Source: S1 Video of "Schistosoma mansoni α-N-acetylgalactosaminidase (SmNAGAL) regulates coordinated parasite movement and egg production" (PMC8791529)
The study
The authors look for α-galactosidase and α-N-acetylgalactosaminidase genes in this parasite, measure where and when the gene smnagal (smp_089290) is expressed, and use RNAi and CRISPR/Cas9 in adult worms cultured in vitro to test its function.

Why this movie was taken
It accompanies daily motility measurements of adult male and female worms after RNAi. Worms were electroporated with siRNA and kept in 48-well plates at 37°C. Two panels side by side, one well each: (A) worms given control siRNA against firefly luciferase (siLuc), which has no schistosome target; (B) worms given siRNA against smnagal (siSmNAGAL). Both are at day three after electroporation. Filmed through a stereo microscope with no fluorescent marker; colours are not reporters. The methods give five adult pairs or ten sex-separated worms per well; the caption does not say which applies here. Frame interval, playback speed and scale are not stated, and no clock is printed.

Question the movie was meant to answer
How do adult worms in the two wells move, and does movement differ between the treatments?

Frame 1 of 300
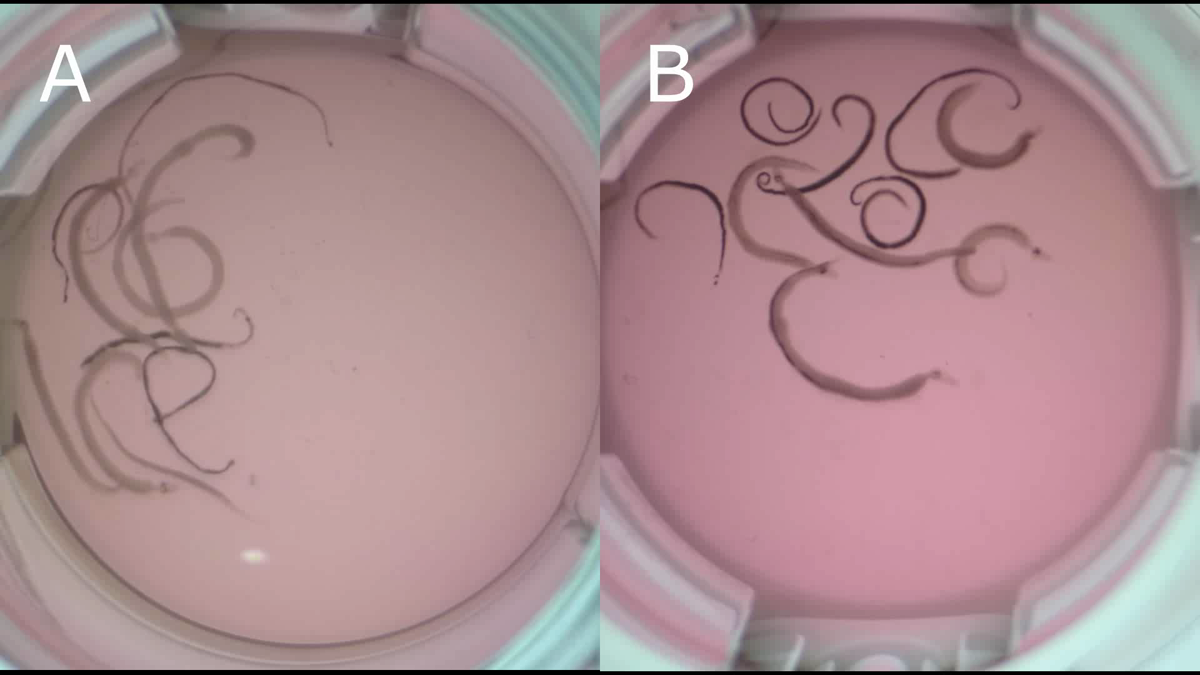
Each well holds adult *Schistosoma mansoni* of both sexes: broad, pale males and thin females, darkened by the haemozoin left in their gut from digested blood. The roughly five thin worms and four or five broad ones in the siSmNAGAL well fit the five-couple format. A male normally carries a female in the gynaecophoral canal formed by his folded body. Beneath a syncytial tegument, circular, longitudinal and oblique muscles bend and lengthen the solid body under nervous control, and suckers provide grip.

The experiment asks whether this movement depends on smnagal, whose predicted enzyme would trim terminal α-linked GalNAc from glycoconjugates, probably in lysosomes. The siRNA should direct destruction of its mRNA, but any effect must wait for existing enzyme to turn over, hence the look at day three.

The siLuc worms are mostly extended in long, crossing curves, gathered along one side of the well. In the siSmNAGAL well, two females are wound into tight coils, others are hooked, and several males hold C-shaped bends. Most females there lie outside a male, so pairing appears largely lost; overlap hides this in the control. Coiling could mean sustained contraction or merely a passing posture, and one frame cannot show motility.

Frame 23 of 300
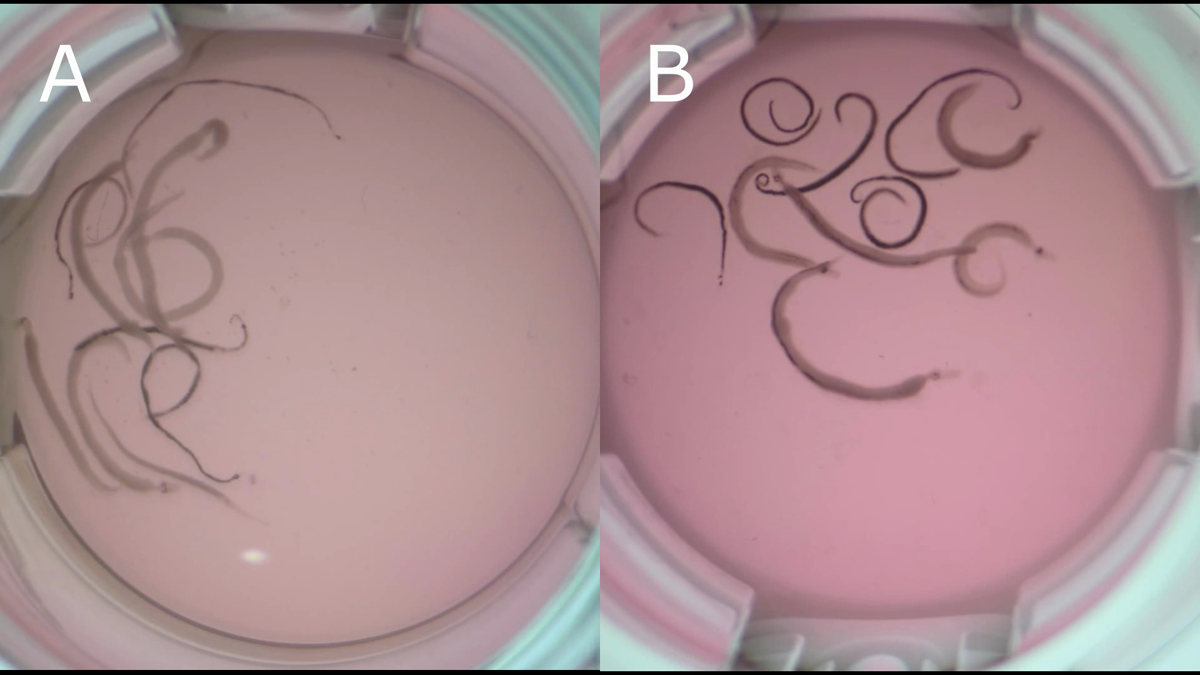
The siLuc worms are actively, if slowly, reshaping their bodies, while the siSmNAGAL worms mostly hold their postures. In the control well, a looped female gradually draws her wide loop into a smaller, rounder one as her free end reaches slightly farther. A male tightens the bend at one tip, and the outlying female straightens part of her arch. These changes build steadily and differ from worm to worm, so they are probably local muscle contractions and relaxations rather than passive drift in the medium.

In the siSmNAGAL well, both coiled females keep the same turns and the males keep their C-shapes, with only slight shifts at a few body ends. That makes a fleeting posture less likely for the coils, but cannot separate sustained muscle contraction from reduced neural drive or general ill health. The interval is a small part of the movie, and its real duration is unknown, so a slow or intermittent mover could still look still.

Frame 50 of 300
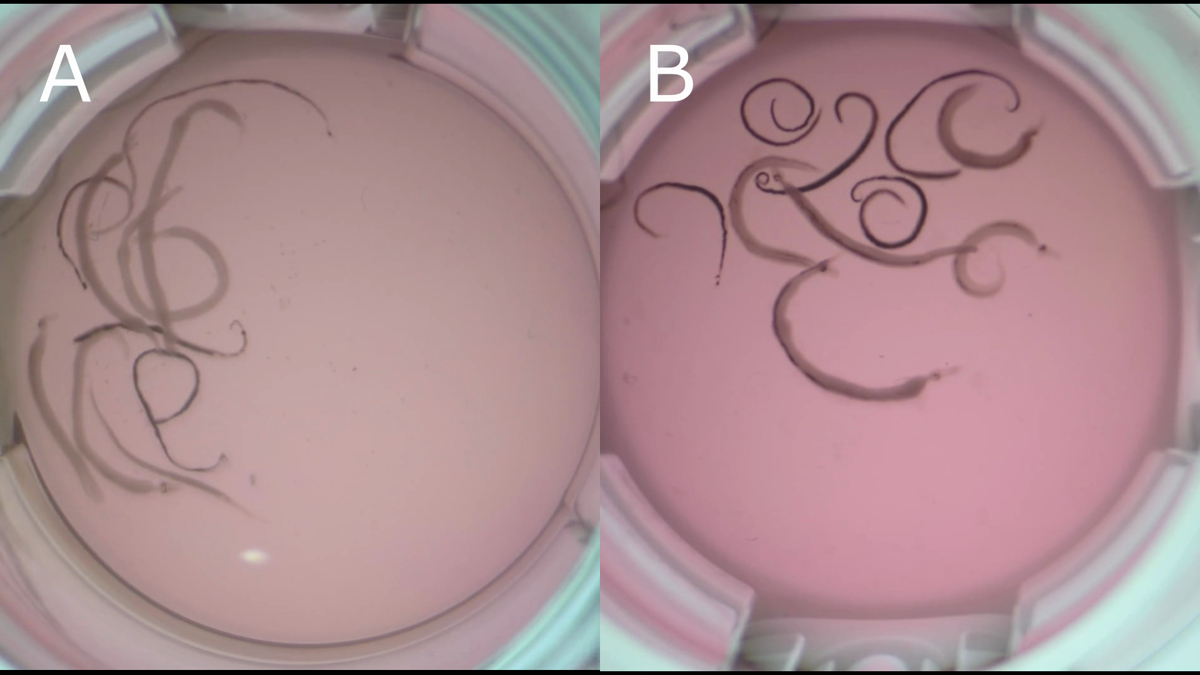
The siLuc worms now reverse some of their earlier bends, which is stronger evidence that nerve-driven muscle is moving them. The male that had tightened a hook at one end holds it at first, then opens it over the second half of the interval and reaches outward. Opening a hook probably means that longitudinal muscle on its inner side relaxes while the outer side shortens, or that circular muscle lengthens the tip. The looped female rounds out her loop while drawing in and bending the free end she had been extending. The male along the wall swings one end inward. Each worm follows its own course, so flow in the medium is an unlikely cause.

The siSmNAGAL worms keep their coils and C-shapes, apart from slight shifts at a few tips. Those small movements suggest that at least some are alive and can still contract locally, with little whole-body bending. The mechanism remains open, whether locked muscle tone, weak neural drive or general decline.

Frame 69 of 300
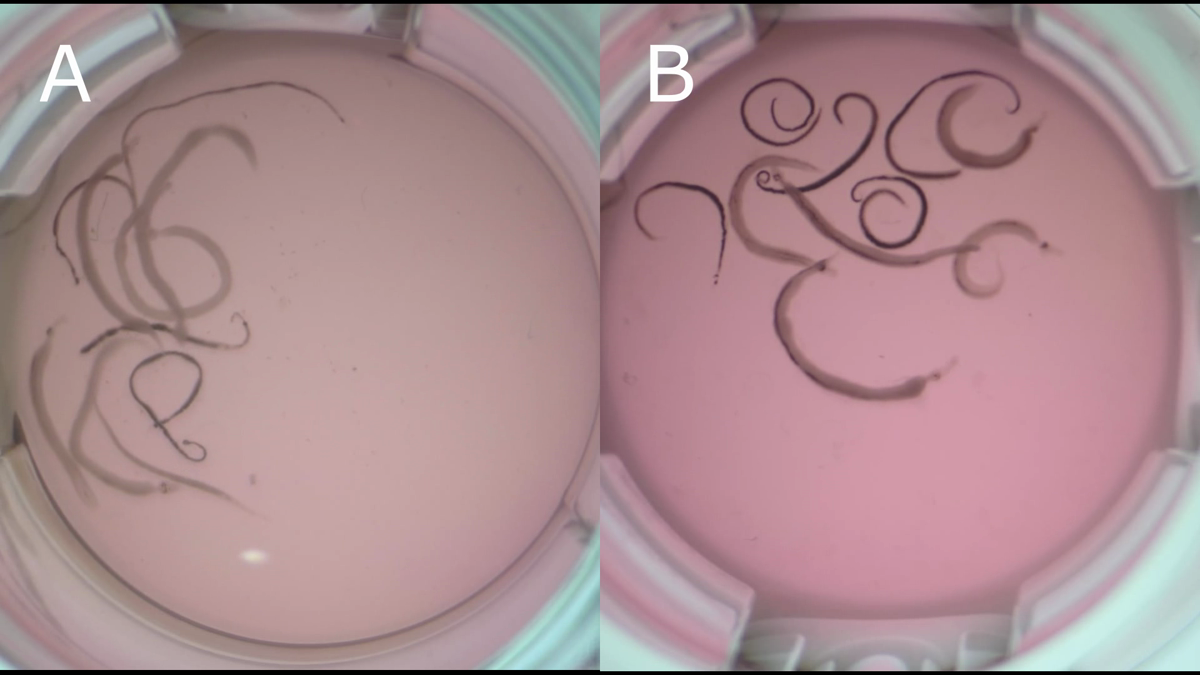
A control female now curls her own tip, so tight curling lies within the normal repertoire, and what sets the siSmNAGAL coils apart is how long they persist. The looped siLuc female steadily winds her free end from an open bend into a small hook, while her loop first broadens and then narrows again. Probably longitudinal muscle shortens along the inner side of the tip while neighbouring segments follow a different program, which implies local nervous control along one body. The male that had opened its hook bends the same end over again, and the outlying female reaches slightly farther. Not every control worm is busy: another female keeps her small terminal hook throughout.

The siSmNAGAL worms show no clear change in their coils or C-shapes, with at most slight shifts at the tips. That strengthens the contrast, but persistent posture alone cannot distinguish sustained contraction from failure to initiate new movement.

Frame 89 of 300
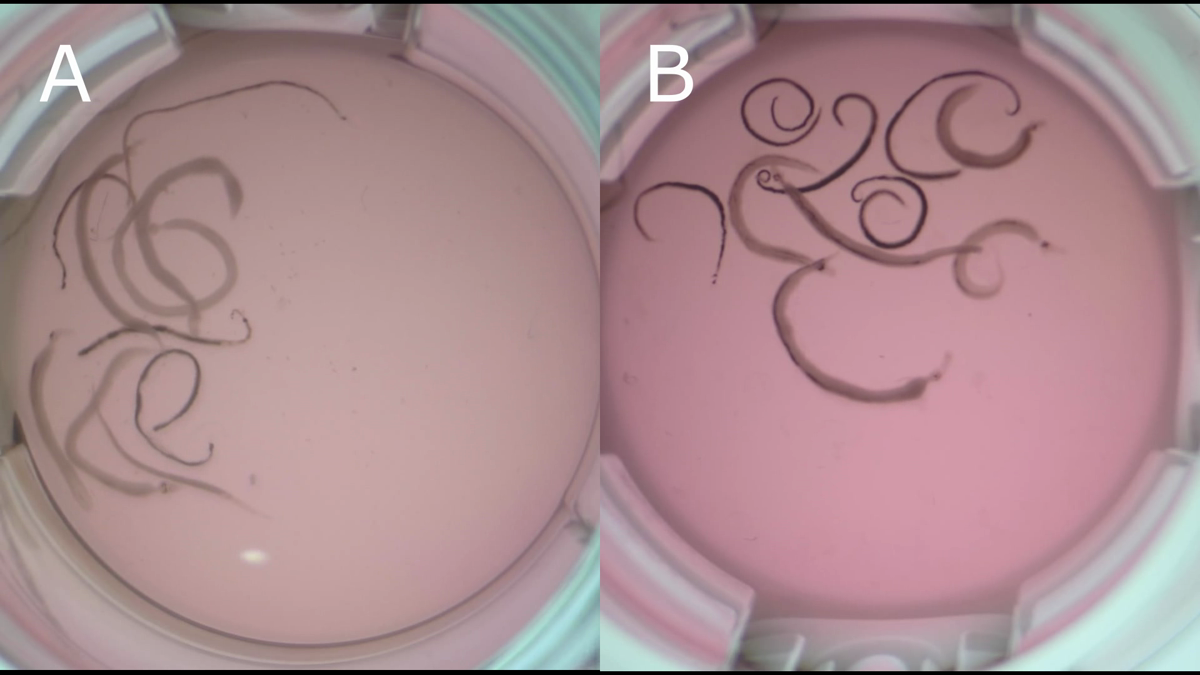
The looped siLuc female undoes the tight curl she made in the last interval, so in a control worm this posture is reversible. She first narrows her loop, then separates the two stretches that crossed, while her hooked tip unwinds progressively into a shallow bend. The shortened muscle along the inside of the hook probably relaxes as the opposing side contracts. The separation at the crossing also shows that the loop was not held together by attachment.

Nearby, a siLuc male steadily draws his arched end back toward the rest of his body while keeping the tip bent over. Longitudinal muscle shortening could do this, though overlap hides whether he also slides. Another female swings her free end slightly toward the wall.

The siSmNAGAL females hold the same coils and hooks, and the males their C-shapes; only a few male tips shift slightly. What these worms lack here is the control's cycle of bending and release, although the cause could still be nerve, muscle or general health.

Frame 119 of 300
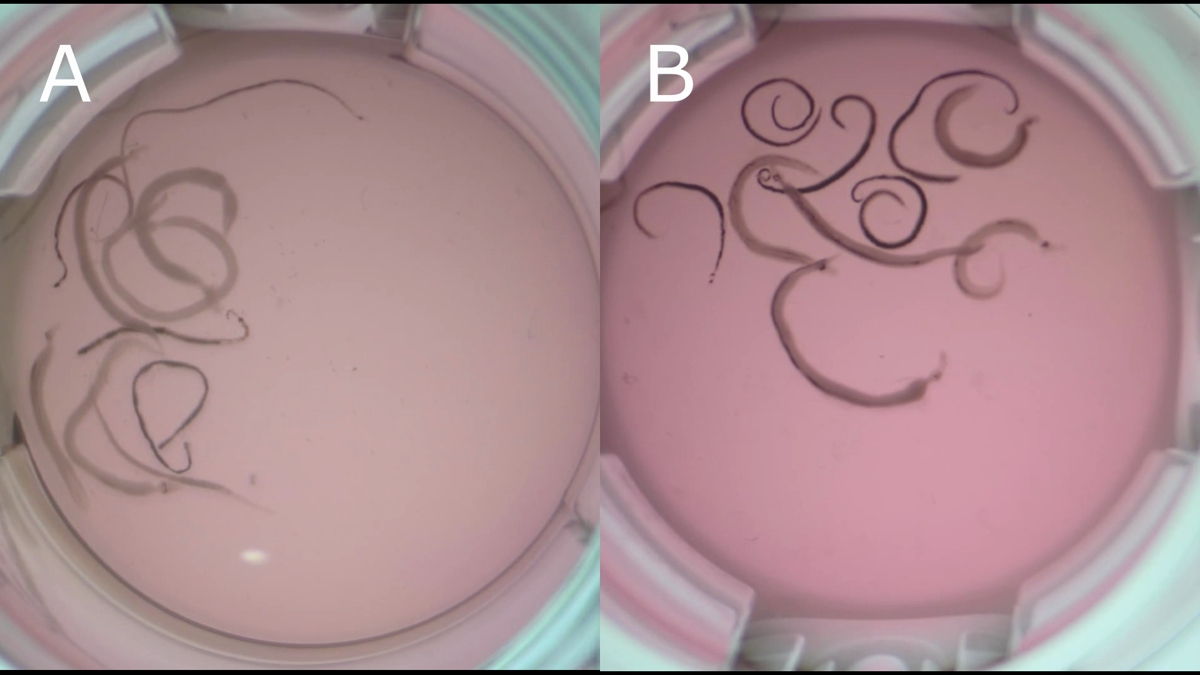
The looped siLuc female closes her body again, reversing the opening seen in the last interval. Her free end first straightens what was left of its hook while the loop's other end reaches toward it. In the second half that other end comes to lie against the stretch behind it, and the free end folds back sharply in a short bend. Her rounded loop also becomes almost triangular as its sides straighten between a few tight bends. Longitudinal muscle is probably shortening at those bends while neighbouring stretches relax or lengthen, which fits finely localised nervous control.

In the overlapping siLuc males, the arched end draws lower, one curve bulges toward the wall, and a body end swings away from the females. The overlap hides which end belongs to which male. The outlying female again reaches slightly farther, while her neighbour keeps her terminal hook.

The siSmNAGAL females keep their coils, but the one curving around a C-shaped male draws the middle of her arc inward. That male's tip shifts a little, and another C-shaped male bows slightly outward by a fraction of his width. Slow contraction therefore persists along the body as well as at the tips, so the deficit looks like greatly reduced movement rather than proven complete paralysis.

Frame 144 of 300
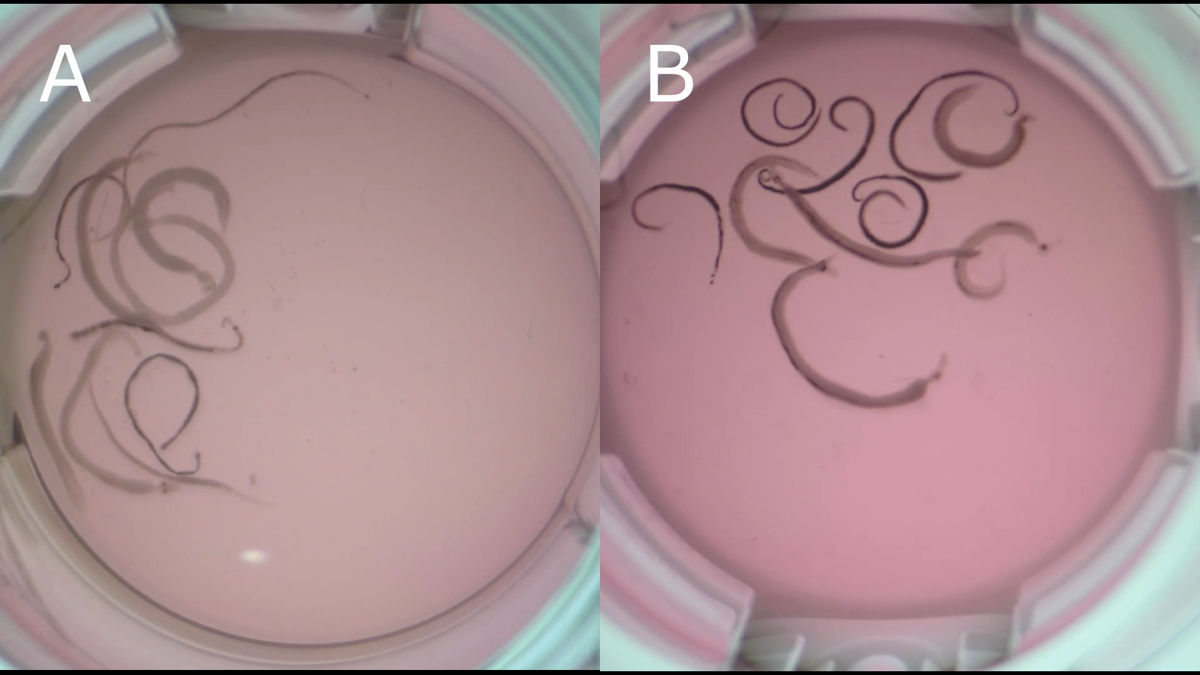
The siLuc worms keep redistributing their bends along the body, with the outlying female now joining in more clearly. She relaxes the sharp bend where she emerges from the other worms, while the crest of her curve sharpens nearer the tip and her far end lifts away. Longitudinal muscle probably relaxes in one region as it shortens in another. The looped female steadily rounds her triangular loop and swings it toward the wall. The bend at her free end first tightens, then opens slightly, again reversing a posture she had just made.

One siLuc male gradually draws the end inside his coil inward, by shortening or bending. The female with the persistent terminal hook swings her opposite end toward the wall, so a fixed hook does not mean an inactive worm; it can be held locally while the rest moves.

In the siSmNAGAL well, the arched female lying apart from the males slowly curls her free end inward, a real bend confined to one part of her body. The other worms show only marginal tip shifts. The treated worms can still bend locally, but they do so little and slowly beside the controls, for reasons that remain unresolved.

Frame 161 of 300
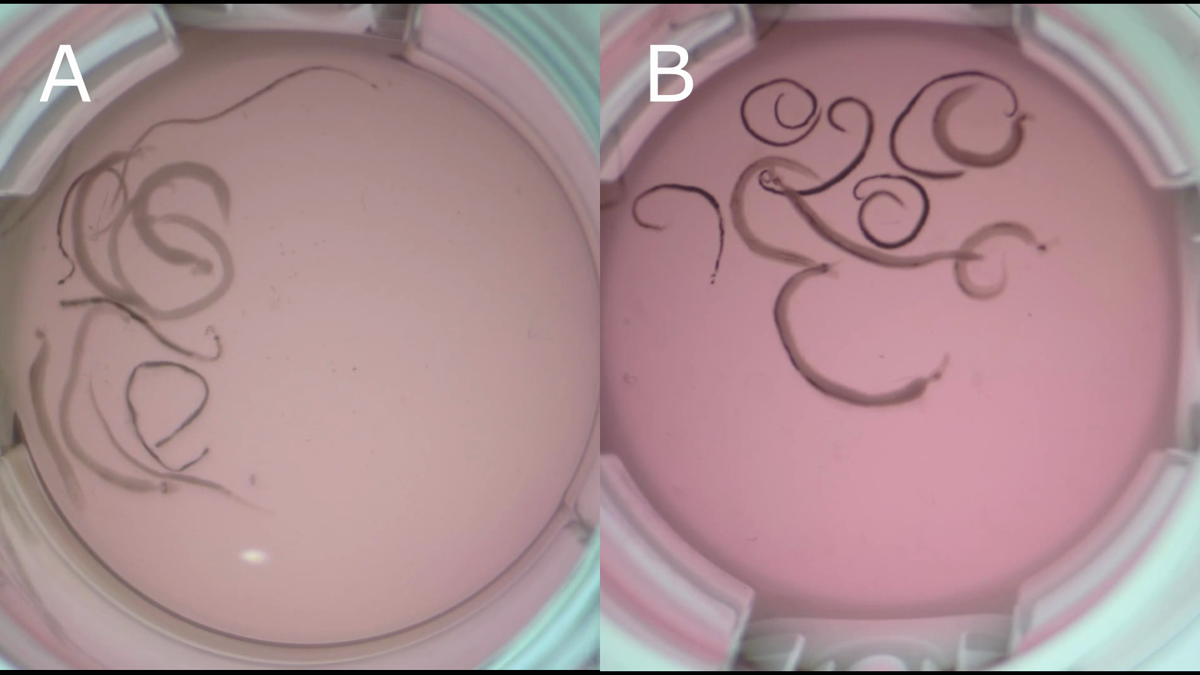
The siLuc worms keep relaxing bends in one place while forming them in another. The looped female opens the hook at her free end, and as this last stretch straightens she starts a new, sharper bend farther back, so the bend passes from the tip into the body behind it. The far side of her loop flattens between newly sharpened corners. Longitudinal muscle probably relaxes along the inside of the tip as it shortens at the new bends. She made a similar switch when she last closed her body, so this may be a recurring pattern.

The female with the persistent hook swings her opposite end farther toward the wall, and the hooked end now follows her, tilting and shifting the whole body. She may be pulling herself along, but contact with the males beneath could also carry her. A male's arched end draws back under her. The outlying female again extends her tip a little.

The siSmNAGAL worms hold their coils and C-shapes, and the arched female keeps the curl she has just made instead of releasing it. Only slight drifts in posture appear, such as one C-shaped male beginning to bow inward. Their greatly reduced movement now spans more than half the movie, which makes a brief pause less likely without identifying its cause.

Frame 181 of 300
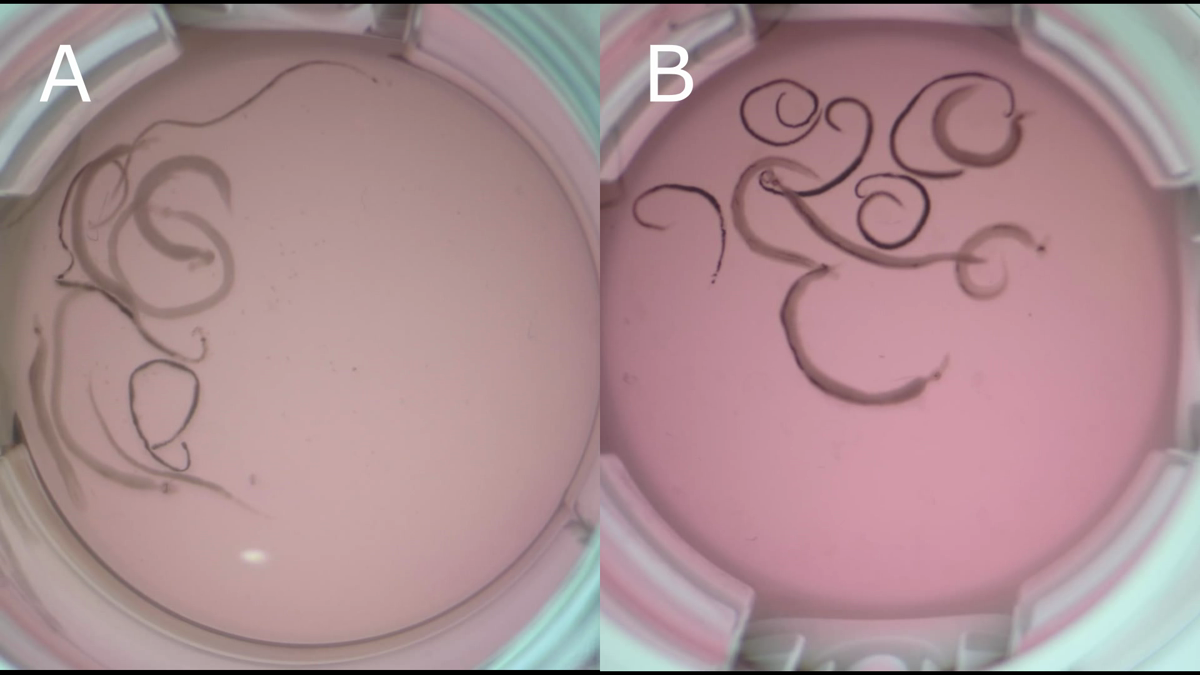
The looped siLuc female completes the fold she had begun, so her free end has now gone through several rounds of curling and release. The new bend sharpens, then the end turns progressively back toward the loop until it lies close beside her other end, while the loop narrows. Longitudinal muscle probably shortens along the inner side of the tip, and this cycling fits ongoing neuromuscular control.

The female with the persistent terminal hook keeps moving toward the wall, where her opposite end rises to meet or overlap another female's tip. Her hooked end follows without opening. The male beneath her swings his arched upper body strongly toward the wall at the same time, so she may be carried as well as pulling herself along. The large coiled male changes little, so activity is uneven even among controls.

In the siSmNAGAL well, one C-shaped male bows his midbody inward by about a third of his width while his ends barely move. This is the clearest sign so far that the treated worms can still bend along the trunk, probably by slow shortening of longitudinal muscle on the concave side or relaxation on the outer side. The coils are unchanged, and no treated worm goes through a comparable round of curling and release.

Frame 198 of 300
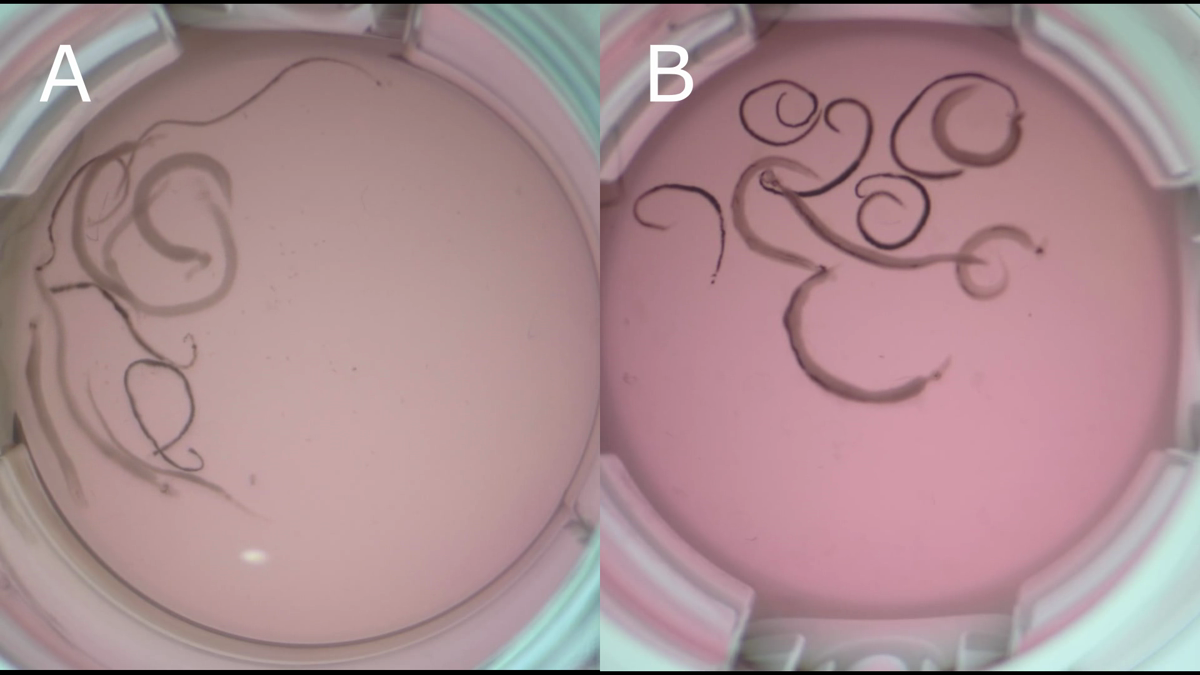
The siLuc females show that their contacts are as temporary as their bends. The female with the persistent hook gradually lowers her opposite end until it lies nearly straight across, while the neighbouring female draws her tip away toward the wall. A gap opens between them, so last interval's meeting was passing contact or overlap, not lasting attachment. The hook stays closed and nearly in place while the other end moves.

The looped female slides one end progressively across the stretch behind her other end, until it projects beyond the crossing, and unfolds that second end into an open hook. Among the large males, a narrow end bearing what look like suckers comes out from beneath the coil and sweeps across to the far side, the biggest male movement of the interval and probably a head end searching by bending its neighbouring trunk. Beneath the females, another male straightens his arched end along the wall.

The siSmNAGAL females keep their coils and curls. One C-shaped male continues to bow his midbody slowly inward, and the nearly circular male pulls in his tip, so that it now reaches the hooked end of the female curving around him. Both movements are small and keep going one way, unlike the controls' quick reversals.

